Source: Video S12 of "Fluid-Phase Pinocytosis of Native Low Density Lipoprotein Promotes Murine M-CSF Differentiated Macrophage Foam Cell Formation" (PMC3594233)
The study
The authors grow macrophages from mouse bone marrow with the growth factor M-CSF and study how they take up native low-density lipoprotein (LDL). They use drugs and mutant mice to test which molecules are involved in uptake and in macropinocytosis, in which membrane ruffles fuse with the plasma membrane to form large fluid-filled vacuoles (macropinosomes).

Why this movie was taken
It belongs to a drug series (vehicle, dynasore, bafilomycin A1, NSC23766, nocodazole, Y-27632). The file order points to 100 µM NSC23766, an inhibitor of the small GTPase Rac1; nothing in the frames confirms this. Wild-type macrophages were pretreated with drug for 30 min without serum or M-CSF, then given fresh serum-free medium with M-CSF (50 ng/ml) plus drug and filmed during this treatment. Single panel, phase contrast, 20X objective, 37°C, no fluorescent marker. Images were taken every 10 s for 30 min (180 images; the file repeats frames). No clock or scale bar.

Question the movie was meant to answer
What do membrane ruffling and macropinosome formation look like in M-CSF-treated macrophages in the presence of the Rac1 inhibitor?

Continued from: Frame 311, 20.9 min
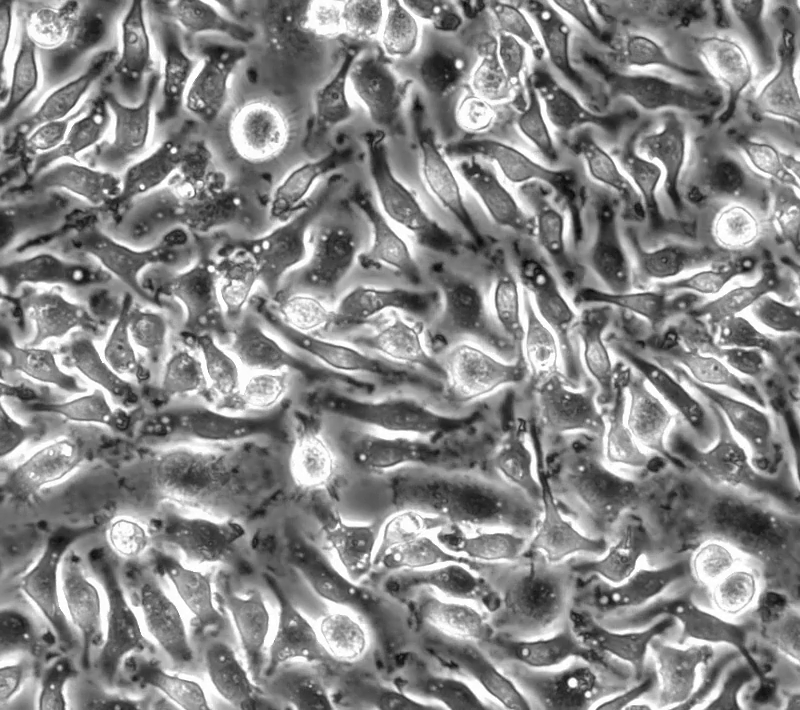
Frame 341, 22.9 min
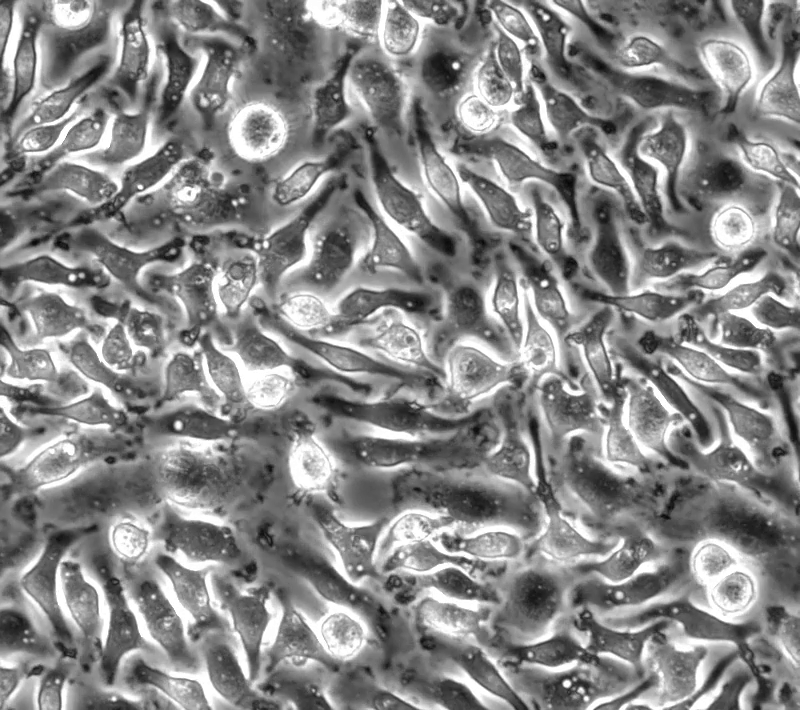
The macrophages still carry folds to vacuoles and then draw the vacuoles inward. In the elongated cell just above the broad flat cell at lower left, the ruffling end holds only small dark curls at 20.9 min. A large, pale body with a dark rim stands there by about 21.9 min, sharpens into a bright sphere by 22.6 min and moves about one diameter toward the cell body by 22.9 min. That is the behaviour of a sealed macropinosome leaving its site of formation.

The bright body in the dark cell near the left edge stays just as bright and loses little area after 22 min, while smaller bodies arrive behind it from the ruffling tip, so this end of the cell keeps taking in fluid. Above the vesicle-filled cell, a cluster of dark rings appears by 21.9 min; most disperse within a minute, but one still encloses a pale centre at 22.9 min and may yet close.

A small spindle cell nearby draws in its long process and becomes compact, probably through loss of adhesion and contraction, while the triangular central cell darkens, suggesting it is re-spreading. NSC23766 still permits ruffling and probable closure.

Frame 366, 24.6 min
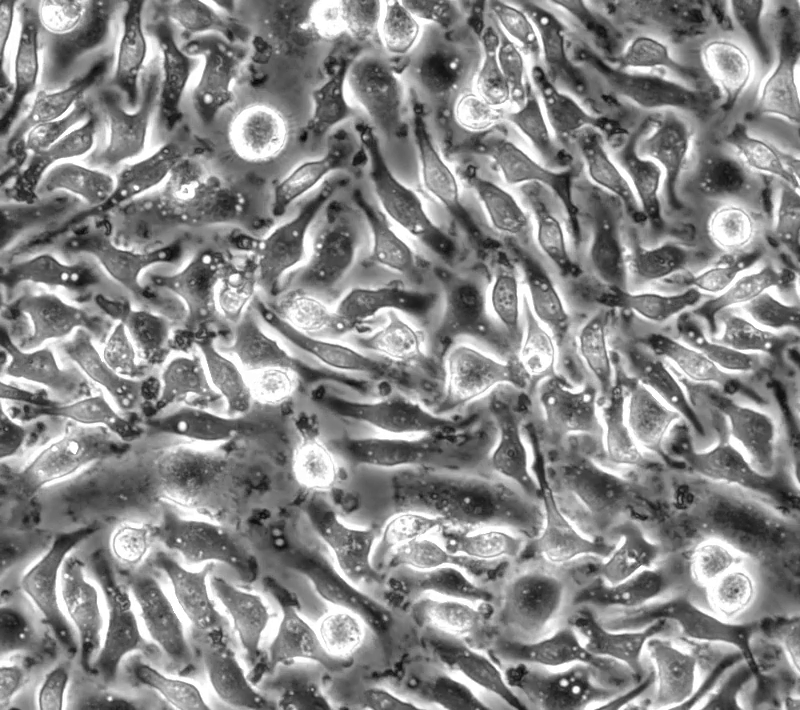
The macrophages now complete a cup that had looked uncertain. Beside the vesicle-filled cell, the last dark ring of the earlier cluster encloses a bright centre by about 23.1 min. It loses its thick rim and becomes a smooth, bright sphere by 23.6 min, which persists to 24.6 min while small folds continue alongside. Ring, filling centre and lasting vesicle at one site favour closure of a macropinosome. The body in the long, dark cell above the broad flat one continues inward and keeps its size.

Most other folds do not visibly seal. Over the broad flat cell near the paired rounded cells, scattered dark folds at 22.9 min gather into open loops by about 23.7 min and remain a crumpled tangle at 24.6 min. Actin has probably bent this dorsal membrane into cups that kept reshaping, with no clear vacuole. Above the dark rod-shaped cell, a compact knot of folds disperses by about 23.7 min and likewise leaves none.

The bright cell with comb-like folds loses those along its lower edge while new ones form at its upper end, suggesting that actin assembly has moved. Ruffle initiation and at least some closure therefore persist under NSC23766.

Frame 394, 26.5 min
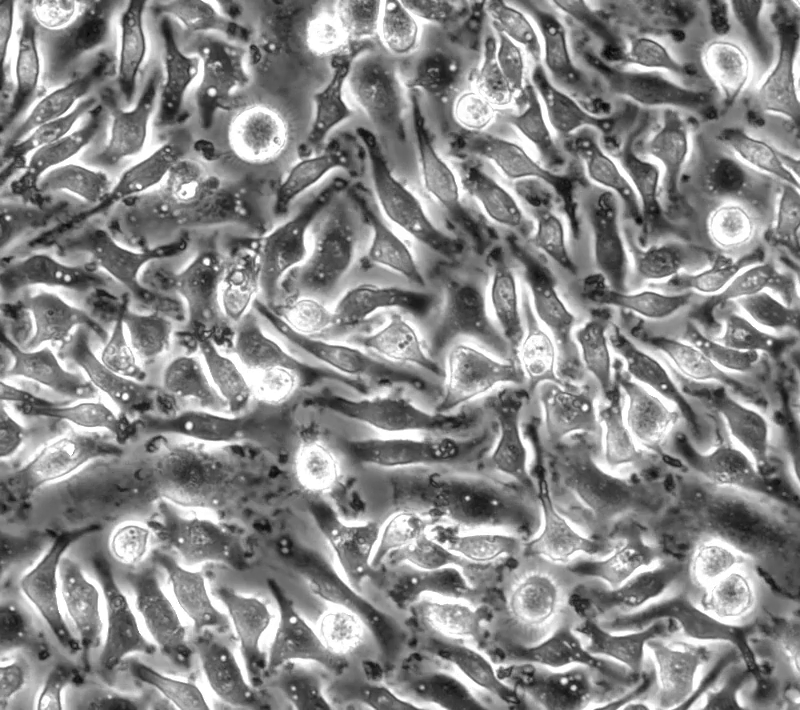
The macrophages keep ruffling, and one burst probably ends in vacuoles. At one end of the lower of the two parallel, elongated cells, a fold at about 24.9 min curls into loops by 25.2 min. It becomes a cluster of round, dark-outlined bodies that persists from 25.6 to 26.5 min, favouring sealed macropinosomes, though closely packed cups remain possible. By contrast, the tangle over the broad flat cell near the paired rounded cells breaks into fragments by about 25.9 min with no clear vacuole, supporting the idea that those dorsal cups stayed open.

The flat, round cell draws in steadily and becomes compact and phase-bright, leaving a radial fringe that is probably retraction fibres still anchored to the dish. Cortical contraction with loss of adhesion explains this; mitotic entry is possible, but no chromosomes can be resolved.

Under NSC23766, membrane folding and probable closure still persist late in filming, alongside active shape change.

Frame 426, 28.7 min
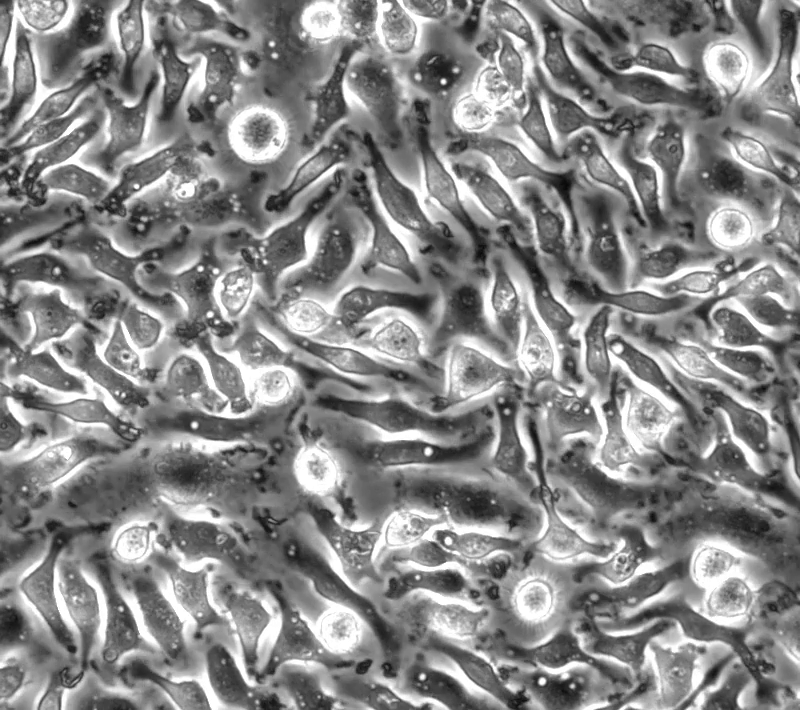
The macrophages are still turning folds into vacuoles near the end of filming, and vesicles are fusing. At the upper tip of the elongated cell beside the large bright, triangular one, membrane arches over by about 26.8 min and closes into a dark ring by 27.3 min. It encloses a bright centre by 27.9 min and leaves a smooth, phase-bright body at 28.3 to 28.7 min. Fold, ring, then vesicle at one site is the order expected for macropinosome closure.

In the lower of the two parallel cells, the cluster I favoured as sealed vacuoles resolves into two bodies by about 27.0 min and one large, bright sphere by 27.3 min, which then moves toward the cell body. In the dark cell near the left edge, two neighbouring bright bodies likewise become one larger body between 26.6 and 27.0 min and then shrink again. Merging supports the view that these were closed vesicles, since open cups would not round up together and travel inward. A small angular loop on the dark rod-shaped cell is too recent to judge.

The flat, round cell finishes contracting into a compact, strongly refractile sphere with its radial fringe still attached. Neither ruffling nor probable closure has been abolished by NSC23766.

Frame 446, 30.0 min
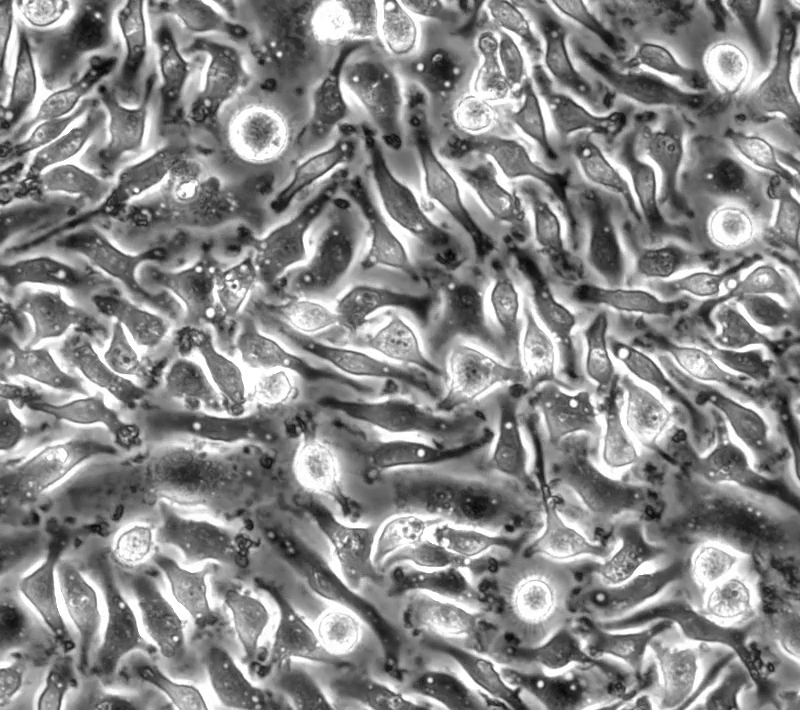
The macrophages are still ruffling and probably sealing vacuoles as filming ends. In the flat cell just left of the large bright, triangular one, a round outline among surface folds at 28.7 min turns phase-bright by about 29.2 min, and the sphere persists to 30.0 min as the folds clear, a likely new macropinosome. The nearby body that followed the fold-and-ring sequence persists, strengthening the case that it sealed. By contrast, a curl on the broad cell below the large rounded one stands from about 29.5 to 29.9 min, then crumples, so it was probably an open cup.

The vesicle-filled cell flattens and loses refractility, exposing its vacuoles, probably by re-spreading after its earlier contraction. The lower parallel cell narrows one end into a thin process while its large fused body moves further from that end toward the cell centre.

NSC23766 has abolished neither ruffling nor probable closure over 30 min. Incomplete Rac1 block or Rac1-independent actin assembly could explain that; at least 20 exchange factors can activate Rac1 (PMC5464116).

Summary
M-CSF receptor signalling normally drives actin assembly beneath the macrophage membrane. Sheets of membrane rise, fold into cups and sometimes seal around fluid, which can carry in native LDL. In this movie the macrophages ruffle at their ends, margins and upper surfaces from the first minutes to 30.0 min, and the field covered by short-lived folds stays near 2.2% with no decline. Most folds come and go within tens of seconds, and many rings reopen or crumple. A minority pass through fold, ring and smooth phase-bright body, which outlasts the ruffle: clear cases appear at 2.7 to 4.4, 18.5 to 20.9, 22.4 to 23.6 and 26.8 to 28.7 min. Several bodies then travel about three of their own diameters toward the cell body, some losing about half their area, and neighbouring bodies merge. These are the steps expected of macropinosome closure, transport, fusion and maturation. Most cells stay attached. Some contract and re-spread, while a few become compact spheres.

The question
The movie answers the question well for presence and only roughly for amount. Under 100 µM NSC23766, the drug named in the movie's legend, ruffling continues throughout and macropinosomes very probably form, because vesicles that arise at folds persist, move inward, shrink and fuse. Phase contrast still cannot show membrane sealing or fluid entry directly. Fold area is within the range of three vehicle movies from the study (about 1.8 to 4.8%), about four times that with the M-CSF receptor blocked (0.5%), and far above that with cytochalasin D (0.1%). Round bright bodies follow the same order. The drug therefore did not abolish either process. A partial reduction cannot be excluded: this series' own vehicle starts with about twice the fold area, but it is more crowded and loses focus midway, and each condition is one field. The movie does not report how far Rac1 was inhibited.

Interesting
1. Bright bodies merge in pairs near 5.1, 13.5, 14.5, 26.8 and 27.2 min, usually close to a ruffling site. Homotypic fusion of young macropinosomes is likely (moderate to high confidence), though overlap in depth could mimic single cases. Pulses of two differently coloured dextrans with a Rab5 marker would test it.

2. Flat or tapered cells become refractile spheres: one at the right by about 13 min, another with a radial fringe by 28.5 min, and a third near the upper right by about 29 min. They may be entering mitosis (moderate to low confidence), since no chromosomes or division were seen; detachment or drug stress is possible. A live DNA dye and phospho-histone H3 staining, with vehicle controls, would tell.

3. Many cups fail while others close, sometimes at the same cell end. In RAW264 macrophages, light-activated Rac1 made cups that closed only after Rac1 was switched off (PMC8203412), so timing of Rac1 activity might decide here too (low confidence). Imaging actin with active-Rac and PIP3 reporters, with and without the drug, would test it.

